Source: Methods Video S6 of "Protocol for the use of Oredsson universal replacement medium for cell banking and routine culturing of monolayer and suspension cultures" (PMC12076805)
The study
The authors give protocols for thawing, growing and freezing cells in OUR medium, an open-formula medium without animal-derived components, and test a version modified for suspension cells (RPMI 1640 base, attachment proteins left out).

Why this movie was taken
To follow cell behaviour continuously between the usual once-a-day checks. It shows a human blood-derived suspension line in the modified medium with albumin from human serum. The text says Jurkat (T lymphocyte) cells, but the video's own heading says THP-1 (monocytic) cells, so the line is unsure. One grey-scale phase contrast panel, no fluorescent markers; the time-lapses were taken on an M3 holographic microscope with a 10X phase contrast objective. Images every 10 min for 92 h; the file has 550 frames. No clock or scale bar is visible in the first and last frames, and no scale is given.

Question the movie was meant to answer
How do these suspension cells behave over several days in this medium, in number, shape, movement and contact with one another?

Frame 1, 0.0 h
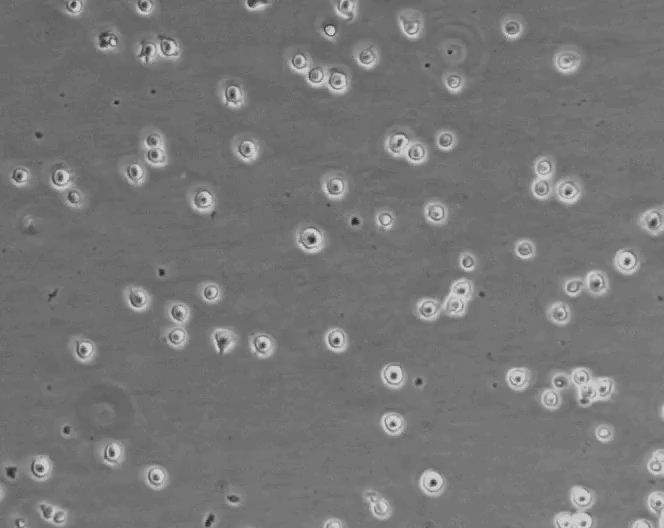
These are human leukaemia cells grown in suspension, either Jurkat T lymphocytes or THP-1 monocytes, since the source's text and heading disagree. Both lines descend from blood cells that do not need to anchor to a surface to survive or divide. In culture they settle loosely under gravity, stay round because cortical actomyosin tension is not opposed by spread adhesions, and typically double in one to two days. The modified medium leaves out attachment proteins and supplies human serum albumin, which carries lipids and buffers the cells. The experiment therefore asks whether this is enough to sustain division and viability, and whether the cells stay free, crawl or clump.

At the start the population is sparse, with roughly 70 to 80 cells and ample free space. Most are round with bright phase halos, as expected of intact, thick, unspread cells. Their differing sizes probably reflect cell-cycle stage and perhaps health. A few are pointed or wedge-shaped, including one among the single cells left of centre, so some may be polarising or touching the substrate. Pairs and small groups could be recent sisters or cells that settled together; one frame cannot say which. The small dark bodies without halos are probably dead-cell remnants or debris.

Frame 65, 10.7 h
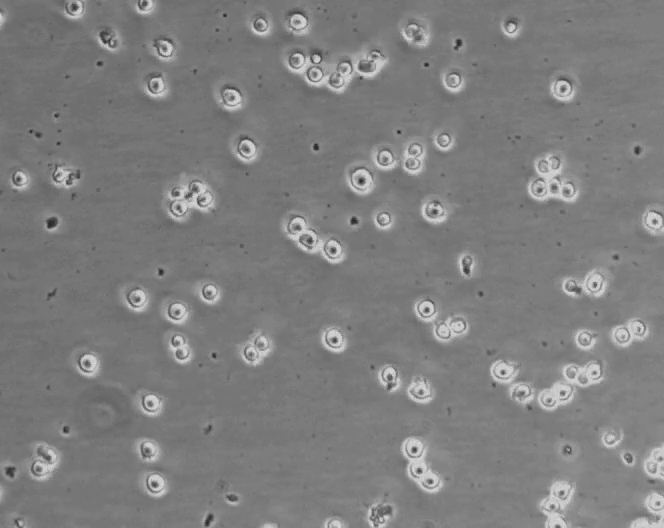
The culture is proliferating, slowly so far, while a minority of its cells die. Several large round cells each give way to a touching pair of smaller cells. The big cell just left of centre does so by 3.2 h, a single below it to the left by 6.9 h and another near the lower left corner by 7.9 h, and two members of the trio at the right between about 9 and 11 h. This fits growth, mitosis and cytokinesis, so at least some of the early pairs and small groups are probably sisters that have not drifted apart, not cells that sought each other out.

Loss partly offsets this gain. A cell at the lower edge breaks into a granular cluster by 8.2 h, and a small cell at the far left does the same by 9.1 h while the intact cell beside it survives. Blebbing and fragmentation suggest apoptosis, though no death marker confirms it. The total rises only modestly, to somewhere in the eighties.

Many single cells barely move in 10 h. The wedge-shaped cell instead travels about two diameters in the first two hours, changing outline repeatedly while its neighbours hold position, which favours active crawling over drift. Most cells stay round and unspread.

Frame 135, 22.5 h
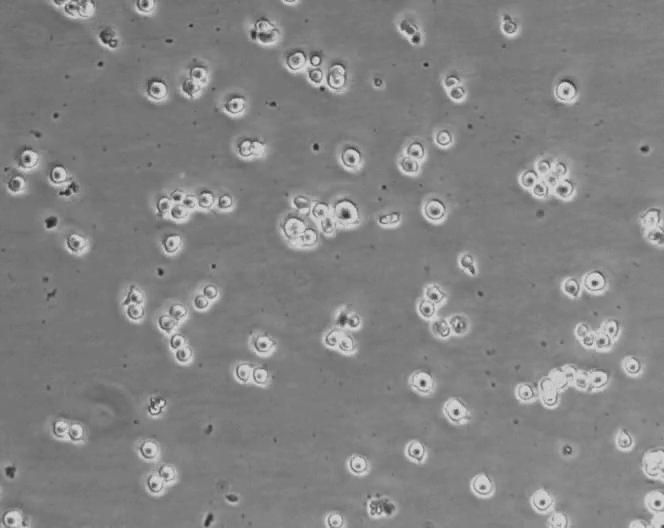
Proliferation now clearly outpaces death, and the cells are starting to gather into clusters. Large single cells left of and near the centre elongate and resolve into pairs of smaller cells, mostly between about 14 and 20 h, lifting the total to roughly a hundred. Many new sisters stay in contact for hours.

Kinship explains only part of the grouping. Near the centre, a very large cell and several neighbours come together, and at lower right separate small groups merge by 20.5 h, then rearrange into a chain by 22.5 h. Such reshuffling suggests loose, reversible adhesion, possibly integrin-mediated, though settling and drift could also bring cells together.

Some cells have active cortices: a small one right of centre rounds up, then extends a tail in changing directions while staying nearly in place, resembling a uropod. This favours cytoskeletal activity over drift alone.

Death continues: an intact cell at lower left turns granular and fragments after 18.6 h, consistent with apoptosis.

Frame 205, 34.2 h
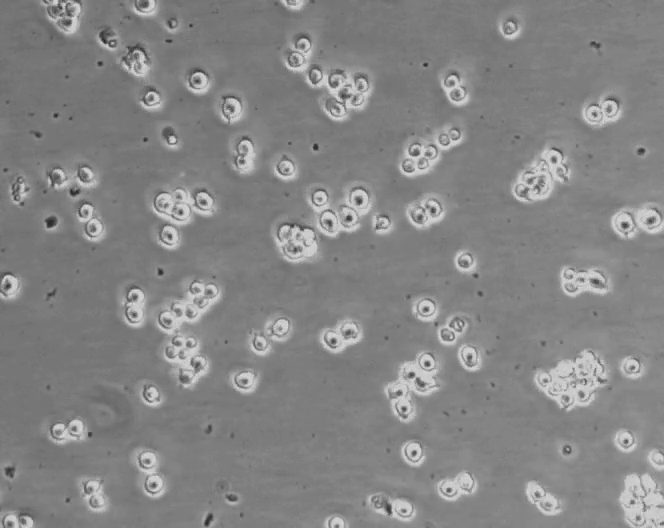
Division continues and cell contacts strengthen locally, so the culture is becoming a mix of compact clusters, pairs and singles. The large single cell at upper right divides by 24.5 h, one right of centre by 26.4 h, and the very large cell in the central group becomes two touching cells by 30.1 h, so it was capable of division. The first two sister pairs are still together at 34.2 h, the upper-right one having moved as a unit. The total is perhaps 130, roughly one and a half times the starting number, though overlap and edge crossings make it approximate.

At lower right the chain gathers neighbours, loosens into a flat sheet by 28.4 h, partly splits, then packs into a thick aggregate. The central group separates, rejoins and separates again, leaving one tight knot beside looser cells. Such exchange supports reversible adhesion; in other leukocytes beta-2 integrins such as LFA-1, binding ICAMs, mediate homotypic adhesion (PMC10886500), but nothing here identifies the molecules.

The small tailed cell right of centre keeps reshaping in place, then rounds up without dividing. A far-left cell turns granular between 28.4 and 30.4 h and fragments, probably another apoptosis.

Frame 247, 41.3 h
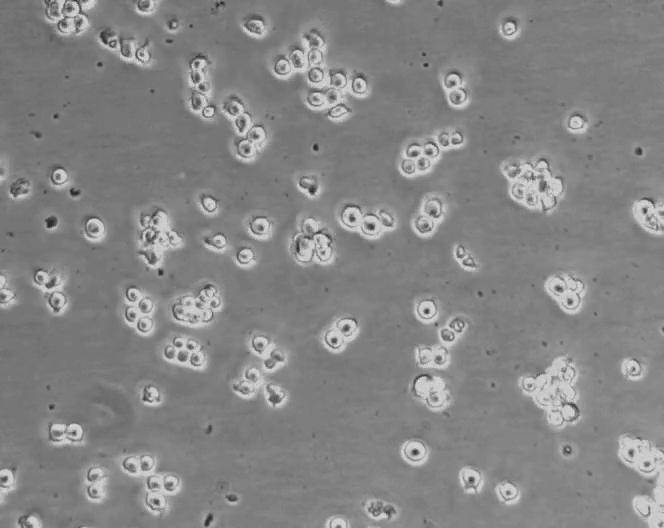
The culture is still expanding by division, while the daughters stay able to separate, crawl and regroup. At left, a stable touching pair becomes four smaller cells between 40.1 and 41.3 h. Its members probably divided almost together, as sisters born at the same time often do. The oval single left of the central knot yields two small cells by 38.9 h; they turn pointed and appear to move apart. Early sister contact is therefore not permanent.

Tapered, changing outlines suggest cortical polarity and motility, though drift may contribute. Clusters exchange members within about an hour: the central knot joins neighbouring cells by 36.6 h, releases some by 37.8 h and is smaller by 41.3 h. The upper-right sister pair probably entered the neighbouring cluster by 36.6 h. This again favours weak, renewable adhesion over fixed junctions.

The compact group of four cells right of centre, with a small pair beside it, hardly moves or divides, so motility and cycling vary between cells. Granular remains persist at the lower edge, while the intact cell that had rested against them moves off after 38 h, still round and bright, so it left and did not die there.

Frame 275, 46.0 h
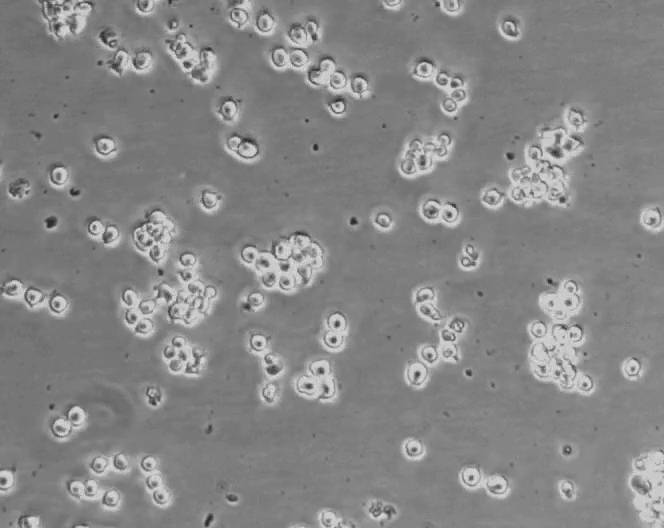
Division continues, but this interval is dominated by groups travelling and fusing, with cells still able to leave them. The large single left of centre stays undivided while smaller cells gather beside it and it moves up to the central knot by about 42.1 h. The one right of centre divides between 42.8 and 43.6 h, and its daughters soon become pointed while staying in contact, so polarity returns quickly after cytokinesis.

The central knot fuses with the trio beside it by 42.8 h, sheds one small cell, then shifts as a unit and takes in more neighbours. A small group enters at the right edge around 44.5 h and reaches the upper-right cluster by 46.0 h, moving several cell diameters. Because singles nearby stay put, bulk flow alone is an unlikely cause; crawling cells probably pull attached partners along, though local drift remains possible.

The adjacent small pair closes up against the compact group of four by 44.0 h, and the group holds more, smaller cells by 45.2 h, so at least one member probably divided in place. At lower left, the rounded remnant of the cell that fragmented at about 20 h shrinks and darkens after 42.6 h. It has stayed in place for over 20 h, so this is probably late breakdown of a dead cell and not a new death.

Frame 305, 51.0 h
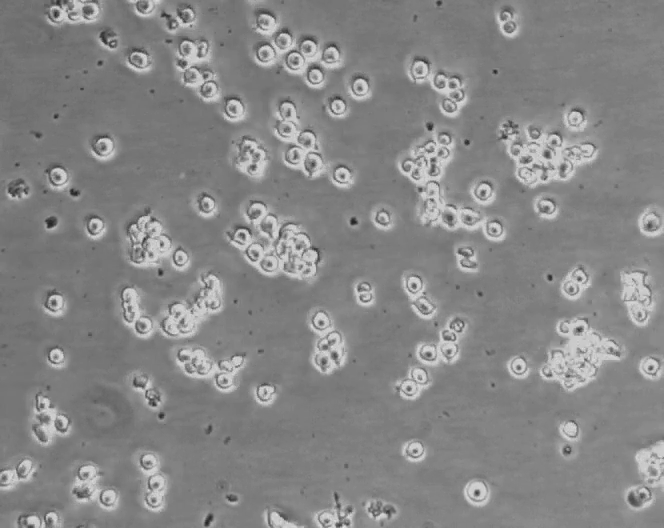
Cells are cycling between clustering and dispersal on a timescale of an hour or two, while division continues. At lower right, two adjoining groups fuse by 46.8 h, stretch into a tapered train through 49.4 h, then compact by 50.2 h and leave a pair behind. Such stretching and recoil suggests motile cells pulling on neighbours held by weak adhesions, with cortical tension possibly tightening the aggregate.

The upper central cells do the reverse, packing into a sheet by 48.5 h and then loosening into spaced singles by 51.0 h. A newly assembled cluster appears beside the crowded, long-static group right of centre by 47.7 h and touches it by 50.2 h. Its cells may have come from the upper-right cluster, which lost its upper portion then, but the transfer is not resolved.

A single cell between the centre and right becomes a tight pair after 50.2 h, and another near the top divides around then. A granular, fragmented body beside the upper-right cluster from 50.2 h suggests a further apoptosis.

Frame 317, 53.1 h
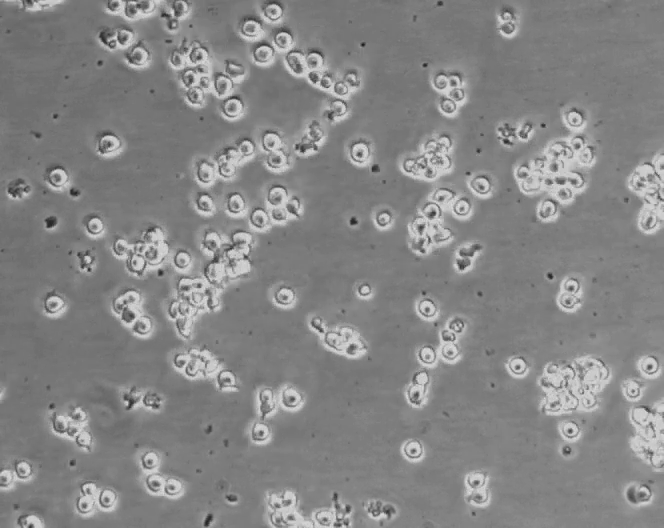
The daughters of one recent division separate within two hours. The tight pair between the centre and right turns, comes apart by 52.4 h and leaves one small cell nearly in place, while its sister moves away and docks on the group below by 53.1 h. Sisters therefore differ in motility soon after birth. By contrast, the large single near the lower right edge divides by 51.4 h and its daughters stay in contact.

The central cluster compacts, moves left, sheds singles and meets the neighbouring group by 53.1 h, while the loosened upper cells line up into a chain. The cluster beside the long-static group right of centre repeatedly touches it and detaches, yet that group stays compact. Isolated cells nearby hold position, which again favours crawling and weak adhesion over flow, though why motility differs is unknown.

A granular body appears beside the left cluster by 52.4 h, on ground that was empty at 52.0 h, so a cell already dead was probably shed or carried there. The two small cells right of centre look darker as they flatten and stretch, but they keep changing shape and brighten again, so this is active reshaping and not death.

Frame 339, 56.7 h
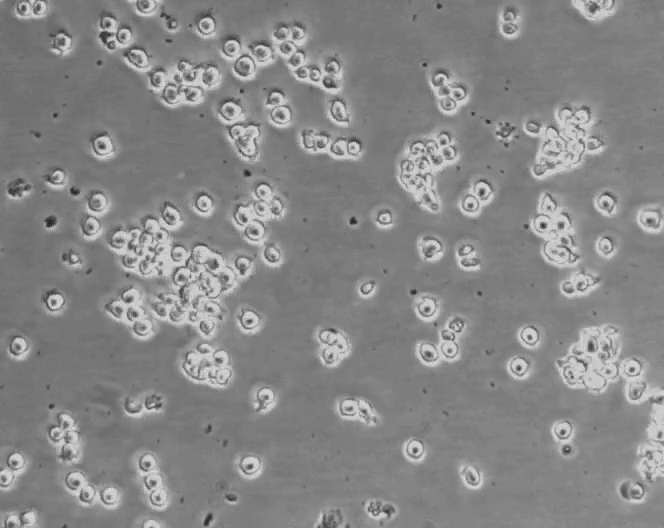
Clusters now fuse into larger aggregates while others break up, so crawling and weak adhesion are in continual competition. The long-static group right of centre finally joins the cluster beside it by 53.7 h. The combined mass stays together and tapers by 56.7 h, while cells leave its edge. At left, the left and central clusters meet and form one broad aggregate. In contrast, the right-edge cluster travels inward by several cell diameters, briefly touches a small trio around 56.1 h, then separates from it and leaves singles behind.

Grouping still has two sources. The isolated single above centre probably divides by 54.9 h, and its daughters join neighbours in a short chain. The new pair below the formerly static group instead forms when a cluster cell docks beside a long-standing single.

The two small cells right of centre keep reshaping almost in place, with bright rims at times, so a cell can have an active cortex without travelling. No new fragmentation is clear.

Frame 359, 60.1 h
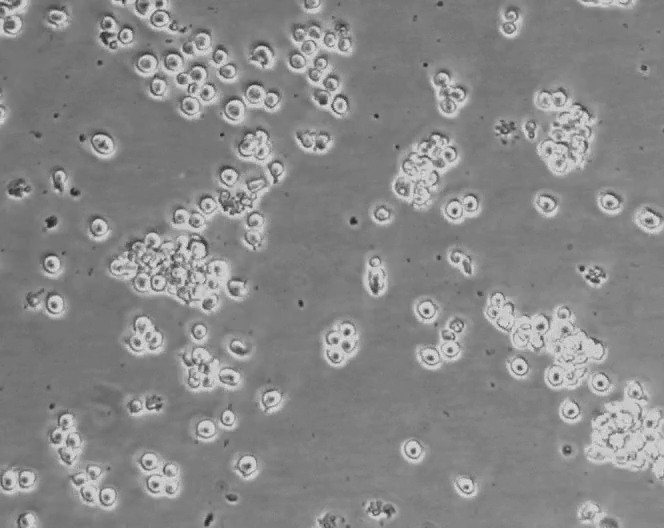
Aggregation continues by groups merging in sequence rather than by steady accretion. At the right, a small trio docks onto the elongated group above it by 57.2 h. The assembly rounds up by 58.4 h, then stretches and joins the cluster below as one chain by 60.1 h. A large aggregate also enters from the right edge and packs together. The small four-cell groups and several singles nearby hold position throughout, so crawling cells pulling on weakly attached partners remain likelier than flow.

Dispersal runs alongside. The left aggregate compacts by 57.9 h but has released a small group by 59.6 h, while the upper cells line up as a chain and then spread into spaced neighbours.

Death can be quick: a single right of the elongated group is intact at 57.1 h, granular at 57.2 h and fragmented by 57.9 h, consistent with apoptosis. Among the central cells, granular fragments appear at 58.9 h where only intact cells were grouped at 58.6 h, so at least one more cell probably died there. The two small cells right of centre keep reshaping without travelling. No new division is certain.

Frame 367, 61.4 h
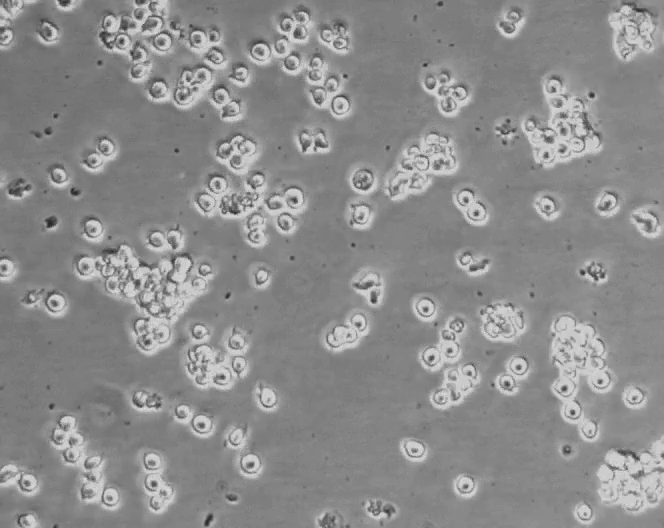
A single aggregate can now assemble and break apart within about an hour, so binding between these cells is easily reversed. The chain at the right packs together by 60.3 h and splits by 60.6 h. Its lower part briefly joins the large lower-right aggregate around 60.8 h, then detaches trailing singles. Its other part moves toward the small group at its left, then resolves by 61.4 h into a tight ball, a loose cluster and nearby singles. Competing traction by crawling cells against weak adhesion would explain this. Fragmented remains beside the upper-right cluster stay put while living aggregates travel, which argues further against flow, although the debris could be stuck down.

At left, the broad aggregate extends downward and meets the stationary four-cell group by 61.3 h. Cells around the central granular material rearrange while that material stays largely in place; no uptake is visible.

Division continues: the large oval single above the left aggregate becomes a touching pair by 60.6 h. A large, round, textured cell freed from the elongated group could be preparing to divide or be damaged.

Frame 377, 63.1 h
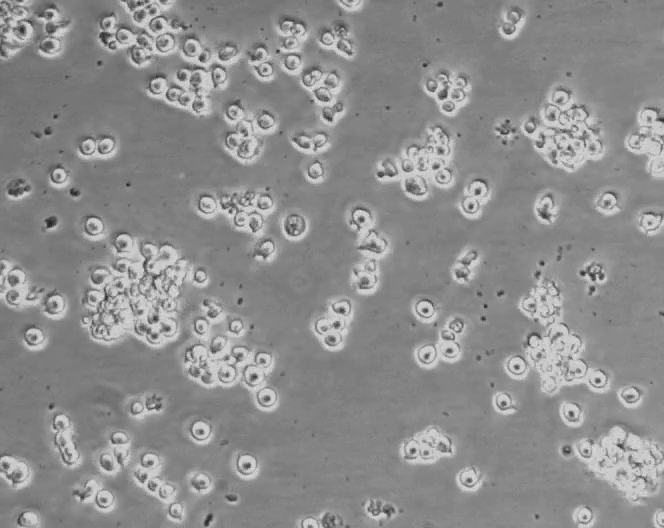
The left aggregate is consolidating by compacting and recruiting neighbours. It draws the attached four-cell group into a rounder mass by 63.1 h, and a pair lying just above separates, with at least one of its cells probably joining the upper rim.

Small units supply much of this exchange. A large and a small cell leave the granular remains together, travel several cell diameters while the debris stays put, and dock on the group below the aggregate by 62.6 h. At right, the tight ball moves away, turns back, stretches and bridges to the larger cluster below by 62.8 to 63.1 h, while the loose cluster descends and picks up a stationary single. Partners hold together in transit, consistent with motile cells towing weakly attached ones.

Contact is not inevitable: the aggregate descending at the right edge passes close to the upper-right cluster without clearly fusing.

The large textured cell drifts leftward, still round and undivided after nearly two hours, so swelling or damage now seems likelier than normal mitosis. No new division is certain.

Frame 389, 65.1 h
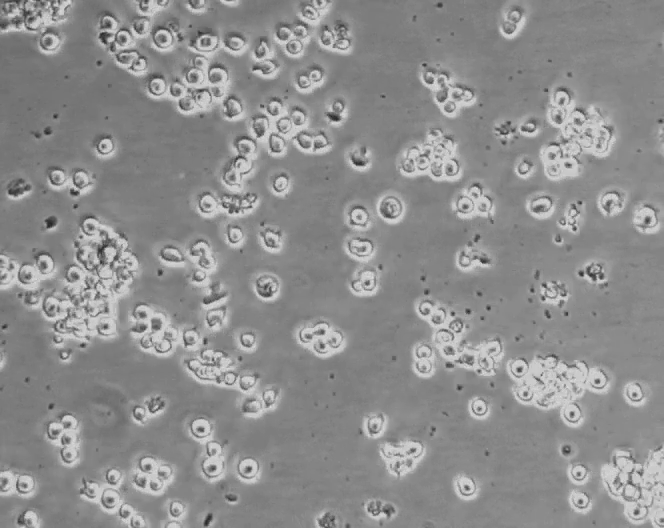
The cells keep swapping between aggregates, and the left aggregate's consolidation proves temporary. It elongates by 63.5 h and extends a small group of cells from its lower side, which links it to the neighbouring group in a continuous chain around 64.5 h, then pulls free by 65.1 h. At right, the two-part cluster splits by 63.8 h; its upper cells move away, touch the lower part again near 64.5 h and end up attached to the small group at its left. They leave fragmented remains that stay put, probably a cell that died within the cluster. The upper-right and right-edge clusters touch at 63.8 h and part by 64.1 h, so even broad contact need not become stable adhesion.

Growth and loss continue together. The stationary pair below the elongated group becomes three cells by 64.8 h, probably by division, while a granular body below the upper-right cluster by 64.5 h suggests another apoptosis.

A second large textured cell leaves the elongated group by 64.1 h. The first, still undivided, has now travelled about six of its own diameters since 61.4 h, for much of the way with nothing touching it. It stays round with no leading edge, so local drift or weak motility could both carry it, and normal mitosis looks less likely still.

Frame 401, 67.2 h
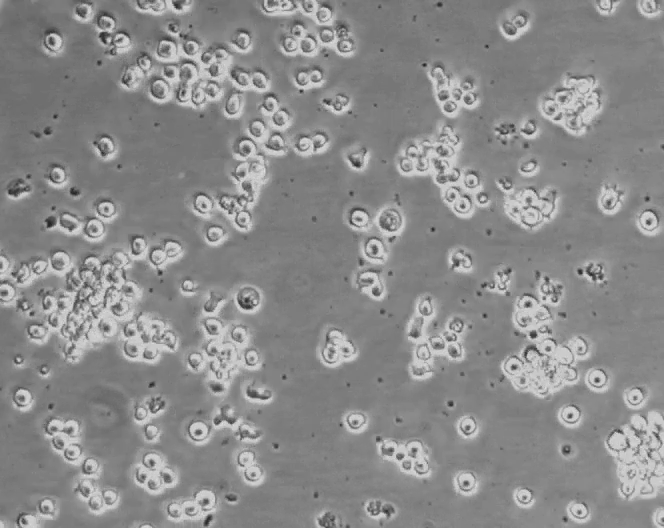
The culture keeps exchanging cells between aggregates, and the left aggregate now shifts from packing to spreading. It connects through its neighbour to the next group by 65.5 h, loses the far link by 65.8 h, then loosens into more distinct cells with singles around its rim. Motile members probably crawl outward once cell-cell adhesion yields.

The upper-right cluster splits by 65.8 h. Its lower half travels several cell diameters and repacks, while the upper half contracts into a compact ball. At right, cells from the elongated group transfer to the cluster below, whose upper side reaches the stationary fragmented remains by 67.2 h. The trio joins the tapered group by 65.8 h.

Near the centre, living cells crowd the granular remains, which bunch up. That debris is therefore not firmly stuck down, though uptake is still unseen.

A large round cell at lower left becomes a touching pair by 66.8 h, probably by division. Both textured cells remain undivided, again favouring damage or swelling.

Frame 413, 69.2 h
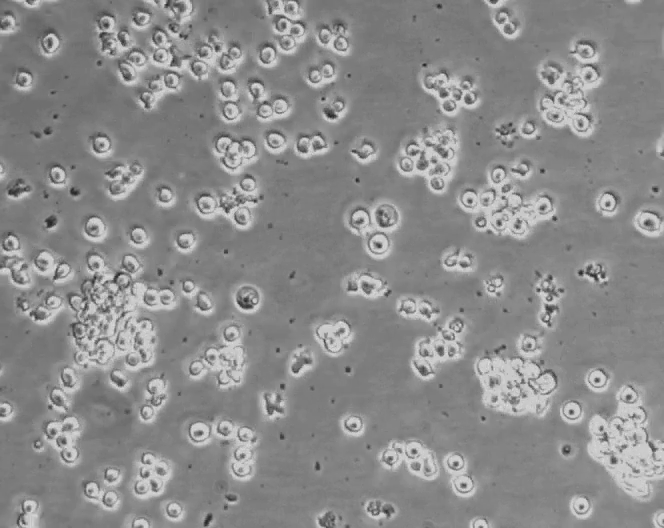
The balance between cell-cell adhesion and crawling now tips in opposite directions in different places, so the culture packs and disperses at once. Beside the left aggregate, the neighbouring group pulls away and stretches by 68.2 h, touches again at 68.5 h, separates by 68.8 h and is firmly alongside by 69.2 h. Repeated brief contact before docking fits weak bonds that hold only when enough cells engage.

At right, the elongated group sheds its lower tail by 67.5 h and compacts, and the shed cells join the cluster below by 68.8 h. The compact upper-right ball instead extends a file of cells by 68.8 h and opens into distinct members. The upper-left sheet scatters into singles and small groups, and the chain below it breaks, leaving a tight four-cell knot.

The lower-right cluster compacts and leaves the fragmented remains behind, again favouring active movement over flow. Near it, a long-stationary single moves beside another by 68.5 h, forming a pair without division. Both textured cells stay undivided; no new division or death is certain.

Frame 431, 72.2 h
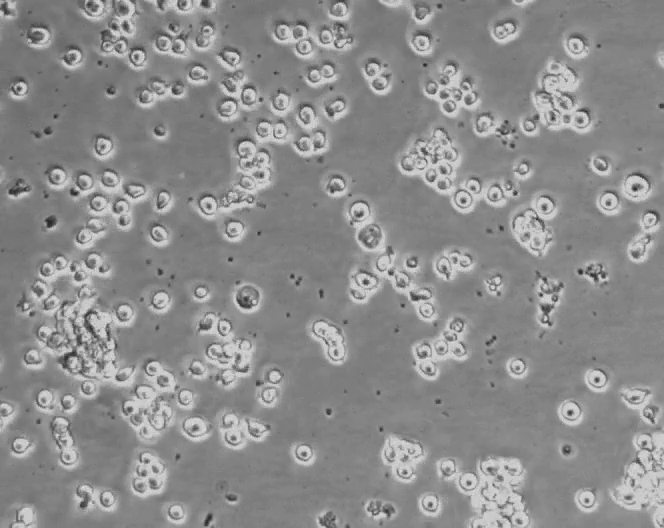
The cells keep crawling against weak adhesion, and the left aggregate now gives members back. The group that seemed firmly docked on its lower side starts peeling away by 69.7 h and is separate by 70.7 h. It packs into a tight knot by 71.7 h and loosens by 72.2 h, so its docking was not stable. The aggregate shrinks to a dense core with cells strung out around it. The core's dark texture could be cell overlap or trapped dead material.

Elsewhere the cluster left of the stationary remains packs, spreads into a chain by 71.7 h, and recoils into a ball by 72.2 h, leaving singles in a row. The tapered group opens into a file of small, pointed cells, suggesting polarised motility. The lower-right cluster travels several cell diameters past stationary singles, again arguing against flow.

Proliferation continues: the large single near the right edge becomes a touching pair by 70.2 h. An unusually large, smooth, bright cell enters from the right edge at about 71.0 h, rests against the upper-right cluster and has left it by 72.0 h; its size suggests a late cell-cycle stage or polyploidy. Both large textured cells remain undivided.

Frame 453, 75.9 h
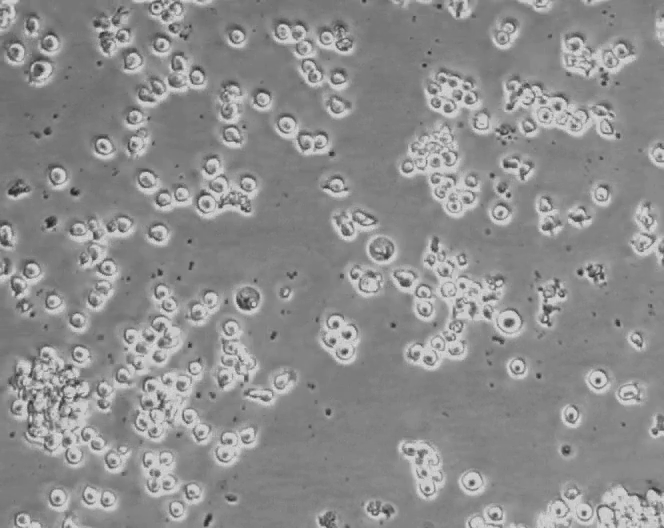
The cells are building larger aggregates again at left and centre right, by moving as groups rather than as lone recruits. The left aggregate spreads, links to the knot below through a row of cells by 73.4 h, separates, and packs near the left edge by 75.2 h. Its dark core opens into bright, rounded cells around 73.4 h, so overlap now seems likelier than trapped dead material. A strip assembled above it by 74.7 h brushes the textured cell, leaves it in place, and reaches the knot by 75.9 h.

At right, the cluster touches the stationary remains, reverses by 74.0 h, and merges with the tapered group by 75.9 h. Leaving debris behind again favours active traction on weak bonds. The very large bright cell docks on this cluster by 74.5 h and is carried along at its edge.

Division continues: a large single at lower right elongates by 72.7 h, is two cells by 72.9 h, and its daughters separate by 73.9 h. The lower-right aggregates mostly leave view, so fewer cells there need not mean death. Both textured cells remain undivided.

